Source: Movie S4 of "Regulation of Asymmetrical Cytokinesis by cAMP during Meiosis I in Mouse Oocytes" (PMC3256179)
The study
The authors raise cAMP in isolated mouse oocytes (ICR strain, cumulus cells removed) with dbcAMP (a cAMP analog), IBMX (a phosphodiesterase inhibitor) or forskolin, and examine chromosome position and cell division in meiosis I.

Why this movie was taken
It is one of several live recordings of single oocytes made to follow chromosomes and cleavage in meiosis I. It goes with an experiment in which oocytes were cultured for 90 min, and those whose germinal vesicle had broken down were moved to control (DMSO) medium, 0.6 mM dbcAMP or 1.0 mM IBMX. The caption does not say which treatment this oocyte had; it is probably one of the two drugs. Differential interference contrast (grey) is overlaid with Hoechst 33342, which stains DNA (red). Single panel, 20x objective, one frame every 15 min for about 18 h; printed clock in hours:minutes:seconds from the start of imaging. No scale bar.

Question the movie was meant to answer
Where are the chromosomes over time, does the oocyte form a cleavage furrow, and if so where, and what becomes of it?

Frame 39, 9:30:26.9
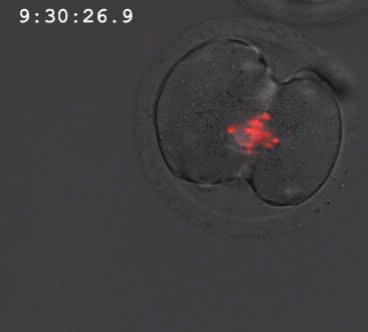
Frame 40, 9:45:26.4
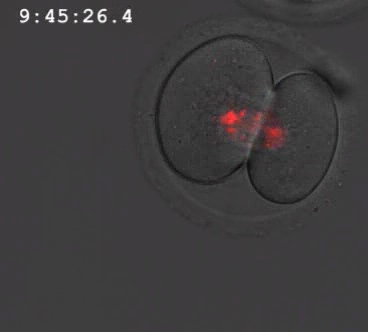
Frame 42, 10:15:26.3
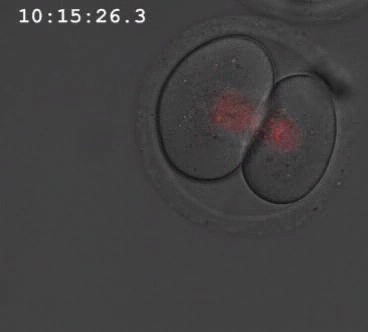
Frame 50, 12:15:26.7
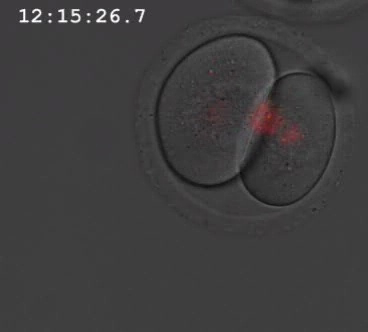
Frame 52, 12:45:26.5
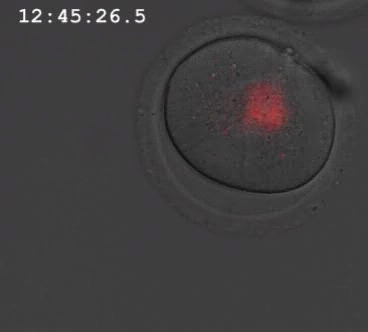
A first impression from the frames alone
A division that looked complete for nearly three hours collapses within one frame interval. Seen: both notches and a continuous boundary persist from 9:45 to 12:15. By 12:30 (notes) and 12:45 the outline is one ovoid cell with no boundary. A failed furrow often regresses soon after ingression, so a long stable phase followed by abrupt loss suggests a late trigger. Inference: an open bridge was probably stabilised by a midbody or contractile ring, which then released. Fusion of two separated cells is a less likely alternative.

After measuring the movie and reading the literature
Late furrow collapse, already shown by the authors
A mouse egg cell that appeared to have split in two for about two and a half hours became one cell again within 15 minutes; the authors already show this oocyte as furrow regression, and their figure has DNA lying on the division plane shortly before the collapse.

What cannot be tested comes first: no dye, membrane or midbody marker exists here, so whether the two lobes were still joined, and what held or released them, is inference.

The observation is right for this one oocyte. It cleaves into two unequal lobes at 9:30-9:45, keeps both notches and a continuous boundary in 11 of 11 frames to 12:15, and is one ovoid cell at 12:30. Contrast across the boundary in the two lower bands falls from 44-63 grey levels to about 10 in one interval. Drift, refocus and splicing are excluded. The cleaved phase is about two and a half hours.

It is not peculiar to this oocyte: 2 of 4 other movies do the same. In S3 a polar body stands apart for about five hours, then opens into the oocyte; in S5 one lasts about three hours, flattens, and is gone. S2 and S1 keep their two cells.

The best reading is failed abscission around trapped chromatin. Lagging DNA spans the furrow as it forms. Red on the boundary is 14%, dips to 7%, then climbs to 30% of the strip signal before collapse; the identical strip in stable S2 gives 0-1% in 15 of 15 sampled frames. Focus limits this, but the authors' own panel of this oocyte at 12:15 shows a bright DNA mass on the cleavage plane. Evidence against: in S3 chromatin has left the visible neck about two hours before collapse, 4 of 24 regressions counted in the paper had no laggards, and many oocytes with laggards completed division. Trapped DNA is therefore a likely contributor, not a proven cause. Re-fusion remains possible. A midbody that stabilised the bridge, or a distinct late trigger, is supported by nothing in the movie.

The paper reports the event. Fig. 3D prints this oocyte at 9:30, 12:15 and 12:45 as symmetric cytokinesis with furrow regression; Fig. 5A shows what appears to be the same oocyte only up to 9:30. The text counts regressions (22%, 17.3%, control 7.5%) and proposes chromatin in the furrow plus weak myosin II. I found no statement of the delay from cleavage to collapse; Fig. S2D shows a quick one, under an hour or so, so lateness is not a rule. Furrow regression over an unresolved DNA bridge is established in human cells. The finding is real but already in the source paper, hence a low score.

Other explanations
(a) Fusion of two fully separated cells, about 15%. For: continuous boundary, broad flattened contact; S3 as above (1 of 3 collapses with a DNA-free visible neck). Against: DNA on the plane at 12:15 in Fig. 3D; S2 lobes in close contact do not fuse in 10.5 h. Needs a continuity test that cannot be run. 
(b) Release of ring or midbody as an active late trigger independent of chromatin, about 7%. No reporter; could also be the last step of the preferred explanation. The paper's reduced myosin II is compatible with it. 
(c) Furrow that never closed and only looked closed in one optical plane, about 2% as a separate cause. Against: boundary in every measured band. 
(d) Refocus, drift or splice, under 1%; the collapse is also in Fig. 3D. 
(e) Imaging damage may contribute to any: drug-free imaged controls regress at 7.5% and 5.5%, below the 17-22% with drug.

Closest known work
Nearest: PMC3256179 (source, opened): same oocyte, same event, same proposed cause. Left as new: only the explicit latency and its comparison across movies. 
PMC12217976 (opened, passages): in human cells unresolved DNA in the plane prolongs the abscission checkpoint and can end in furrow regression and binucleation; same logic, different cell type. 
PMC8160109 (opened, passages): review; actin patches are thought to stabilise the canal until bridges resolve, and destabilisation gives binucleate cells; same idea, somatic. 
PMC10654508 (opened, passages): normal mouse oocyte midbody and late abscission, egg-polar body connection before abscission; no collapse in passages read. 
PMC3878103 (opened, passages): MKlp2 inhibition blocks polar body extrusion; no late collapse in passages read. 
PMC4074394 (opened, search terms found nothing; abstract seen in search): DMSO gives 2-cell-like mouse oocytes; regression not found.

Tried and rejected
Refocus, drift or splice at frame 51: rejected. 
First S2 DNA comparison used a higher threshold (18) than S4 (12); repeated at threshold 12 and with the identical strip in a check, same result. 
Lobe area before and after: segmentation failed at 36-37, after 47 and after collapse, so no volume claim. 
Absolute DNA amount: rejected, total red swings with focus. 
Whole-box step detector: finds cleavage in all four movies tested, but ranks S3 and S5 collapses below cleavage (S3 frames 73-74 at 2.23-2.26; S5 60-61 at 2.25-2.30) and also flags S2 frame 43 (3.11), where no collapse occurs, so it is not specific. 
'Long stability is unusual': rejected, S3 and S5 also persist for hours. 
'Sudden loss implies a late trigger': not testable at 15 min intervals.

